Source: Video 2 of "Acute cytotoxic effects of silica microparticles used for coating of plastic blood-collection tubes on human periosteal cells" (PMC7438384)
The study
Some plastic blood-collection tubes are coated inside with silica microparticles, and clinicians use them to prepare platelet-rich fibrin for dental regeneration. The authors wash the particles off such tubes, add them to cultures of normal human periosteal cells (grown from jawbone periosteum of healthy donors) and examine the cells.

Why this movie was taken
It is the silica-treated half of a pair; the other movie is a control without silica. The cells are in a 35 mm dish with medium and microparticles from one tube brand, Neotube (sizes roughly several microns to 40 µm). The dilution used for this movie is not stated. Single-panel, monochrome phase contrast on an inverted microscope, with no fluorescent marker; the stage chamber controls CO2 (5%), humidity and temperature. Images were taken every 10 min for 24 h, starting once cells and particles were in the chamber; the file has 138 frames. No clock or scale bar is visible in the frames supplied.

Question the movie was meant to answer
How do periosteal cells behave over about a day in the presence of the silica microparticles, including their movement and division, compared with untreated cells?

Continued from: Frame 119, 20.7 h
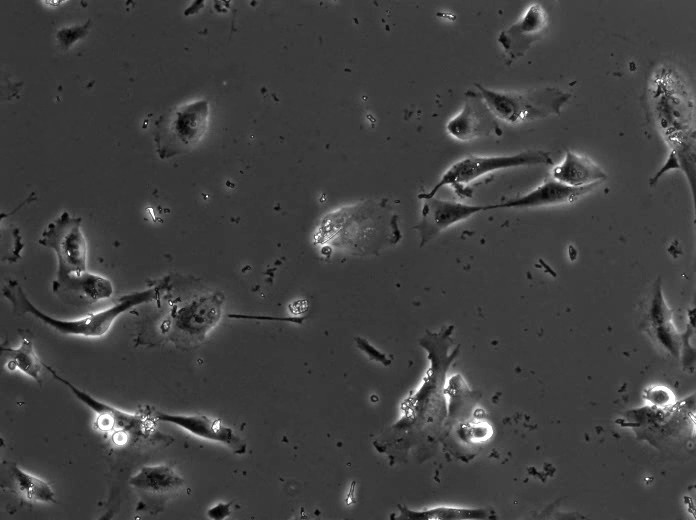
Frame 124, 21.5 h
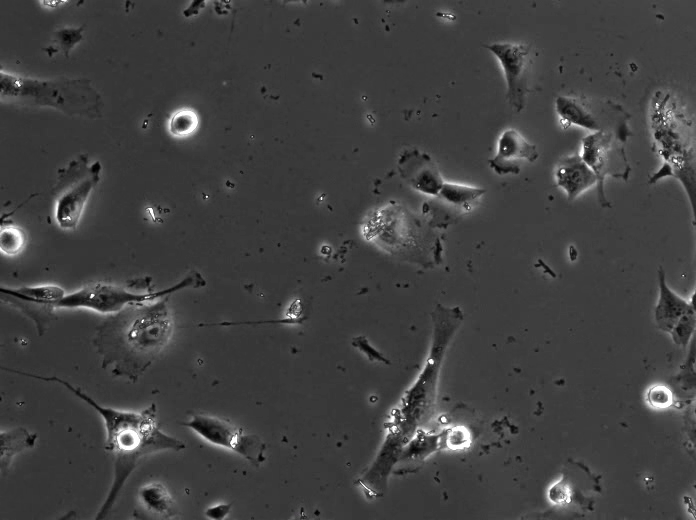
Periosteal cells start new rounding while others pull free of neighbours. The solitary upper-left cell stays flat until 21.2 h, then detaches most of its margin and is spherical by 21.5 h; a left-edge cell also rounds. Both are probably entering mitosis, though no daughters exist yet. The lower right-hand sphere is still single after about 5.4 h as its neighbour's lamella withdraws. The mid-right daughters draw back together by 21.2 h instead of parting, so their bridge shortens rather than snaps.

On the lower-left branched cell, two bright spheres merge into an oval by 21.2 h, then one sphere about four-fifths the area of other rounded cells here. That is large for a bleb; coalescing fragments, or an attached cell whose cleavage furrow reopened, would fit, though overlap is possible. The cell's link to the clump-bearing spindle gives way by 21.5 h, and the spindle shortens.

The broad left-hand cell advances away from its straight process, which lengthens and thins into a beaded strand held by a fine tether.

The granular silica carrier crawls rightward, leaving one margin particle behind but keeping its main cluster, so that cluster is held more firmly or engulfed.

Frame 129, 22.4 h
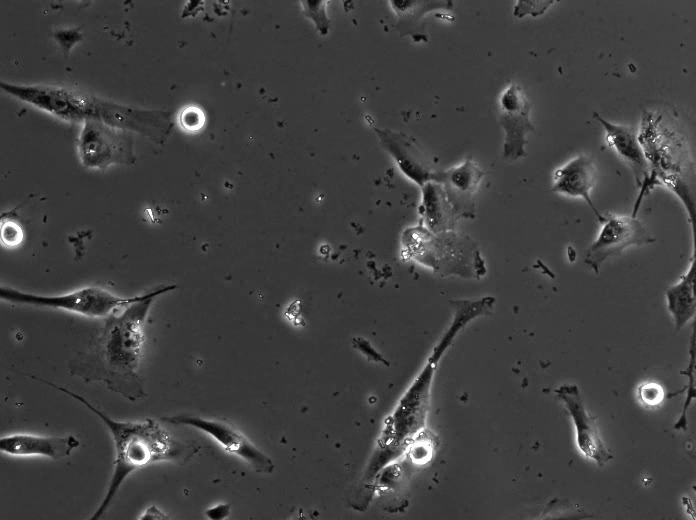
Periosteal cells disperse from contacts while new rounding has yet to yield daughters. The upper-left sphere and the left-edge sphere both stay single for about 0.9 h, and the lower right-hand sphere for about 6.3 h, so only the last is clearly outside the pace of the divisions seen here.

The broad left-hand cell's beaded tether vanishes by 21.7 h while its silica clump stays behind. Probably the strand came off and recoiled, so the dish or other adhesions held the clump.

Right of centre, the cluster of three opens until thin processes alone link some of its cells. One neighbour crawls left to join the mid-field group, whose two upper cells stretch apart. At lower right, a cell forms a fan, then crawls upward with bright particles trailing at its rear.

A dark aggregate meanwhile drifts across open dish with no visible cell touching it and lodges by a fixed particle. Similar dark specks occur in the untreated control, so it may be culture debris rather than silica, and its motion shows that loose material can move without being hauled. The merged sphere on the branched cell stays single, so its two parts had not merely overlapped in passing.

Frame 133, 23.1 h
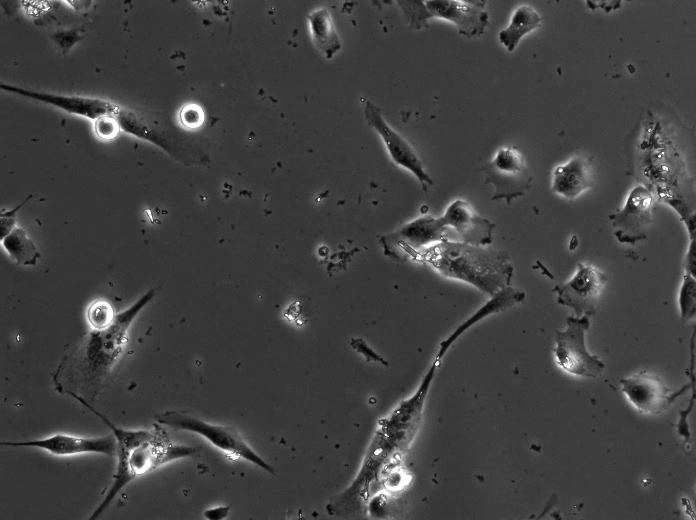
Periosteal cells leave rounding by different routes while new cells enter it. The lower right-hand sphere flattens from 22.8 h into one spread cell with no daughter visible, after more than 6 h. It therefore survived, having either slipped out of mitosis without cleaving or never divided at all; overlap could hide a sister. The left-edge sphere instead elongates at 22.8 h and flattens into what look like two adjoining cells by 22.9 h, so it probably divided. The upper-left sphere remains single after about 1.6 h.

The long left-hand spindle collapses into a sphere beside the broad cell by 22.8 h, and the cell beneath the upper-left spindle follows by 23.1 h; both may be entering mitosis.

Right of centre, the cells' linking processes give way by 22.8 h and their owners compact. The lower-right cell contracts, then fans upward to meet one, its bright particles still at the rear. The granular silica carrier meets the tall cell's tip, and both stay in contact rather than visibly recoiling.

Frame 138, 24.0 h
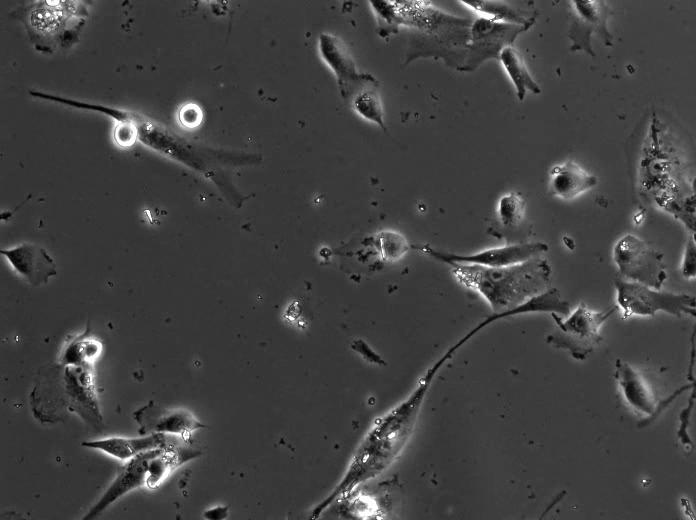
Periosteal cells are still dividing and hauling silica after a day with the particles. The sphere beside the broad left-hand cell becomes two lobes by 23.6 h, about 0.8 h after rounding, and starts to lose its shape by 24.0 h, so its rounding was mitotic. While round it shifts with its neighbour, which draws in its upper process and spreads a lamella down and left; probably cell-cell adhesion carries it once its grip on the dish weakens. The sphere on the upper-left spindle travels similarly, single after about 0.9 h; its solitary neighbour is single after 2.5 h, suggesting delay or stress.

At mid-field, a cell leaves the cluster by 23.6 h carrying the bright rod, then spreads over a dark aggregate that may be culture debris. Its rod now lies across its rounded body, compatible with surface attachment or uptake. Two upper-middle cells crawl together and touch by 23.8 h. Silica therefore prevents neither crawling nor division here, though only comparison with the control can reveal changed rates.

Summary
Human periosteal cells crawl by spreading lamellipodia, gripping the dish through adhesions and contracting their rear; they round up to divide, then respread. At 0.0 h many were compact with ruffled skirts, probably still settling. Over the next hours they flattened into spindles and fans, crawled, and pushed, carried or dropped silica. Strong traction often outran rear release, so tails stretched and snapped (about 4.7, 10.7, 14.0–14.4 and 16.6 h), leaving strands on the dish.

Divisions ran throughout: mid-field pairs by 2.6 and 3.7 h, others at 4.7, 8.2, 8.8, 10.3 and 14.5 h, several between 16.8 and 19.6 h, and one at 23.6 h. Most cells cleaved 0.3–1.2 h after rounding, a few took up to about 2 h. Daughters usually flattened within about an hour and crawled apart; some bridges gave way under probable traction (17.7–17.9 h), but the mid-right pair drew back together by 21.2 h. Particle-bearing cells also divided (4.7, 8.2 and 17.2 h). By 24.0 h cells were spread, laden and still rounding, with no unambiguous death, though fragments and odd rounded bodies appeared.

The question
Partly. Periosteal cells with silica around and on them keep migrating and dividing for about a day. Crawling with cargo is visible at 6.3, 9.6 and 24.0 h, and laden cells cleave at 4.7, 8.2 and 17.2 h. In the untreated control, nine cells that could be read cleaved after 0.3–1.2 h, apart from one that took about 2.3 h, so the typical pace overlaps. Control cells also leave broken strands that shorten. One field per condition cannot settle whether speed, division rate or mitotic duration changed. One cell here stayed round from about 16.1 to 22.8 h, longer than any cell followed in the control, but nothing ties this to silica. Phase contrast cannot separate uptake from surface attachment or reveal subtler toxicity, and the particle dose is unstated.

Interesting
1. One cell stayed spherical for over six hours, then flattened with no visible sister. It could be mitotic slippage, yielding a tetraploid cell, or non-mitotic rounding. Sure of the delay, unsure of the cause. Test with H2B-fluorescent protein imaging, with and without particles.

2. Two furrows may have reopened: a cell with a silica plate across both lobes at 11.9 h yielded only one body that could be followed, and two daughters of 19.6 h merged into one laden patch by 20.1 h. Asbestos fibres produce binucleated cells through cytokinesis failure in other human cells [PMC5355243]; here overlap is just as likely. Unsure. Test with membrane and nuclear labels, counting binucleate cells against the control.

3. Cells pass silica between them: a clump dropped after 11.4 h was covered by a spindle by 13.7 h. This suggests reversible surface attachment, perhaps through adsorbed matrix proteins, for some pieces; other clusters stayed with their carriers. Fairly sure of the handover. Test with fluorescent silica plus membrane dye, a surface quench and confocal sections, and with integrin blocking.

4. Cells leave snapped tails and fragments that later shift, shorten or, in one case, lengthen about threefold (11.4–13.7 h). Residual actomyosin activity, elastic recoil or drift could do this. Strands are also shed in the control, so breakage does not require silica. Sure of the breakage, unsure of the mechanism. Test with an actin reporter, a myosin inhibitor and tail counts in both conditions.

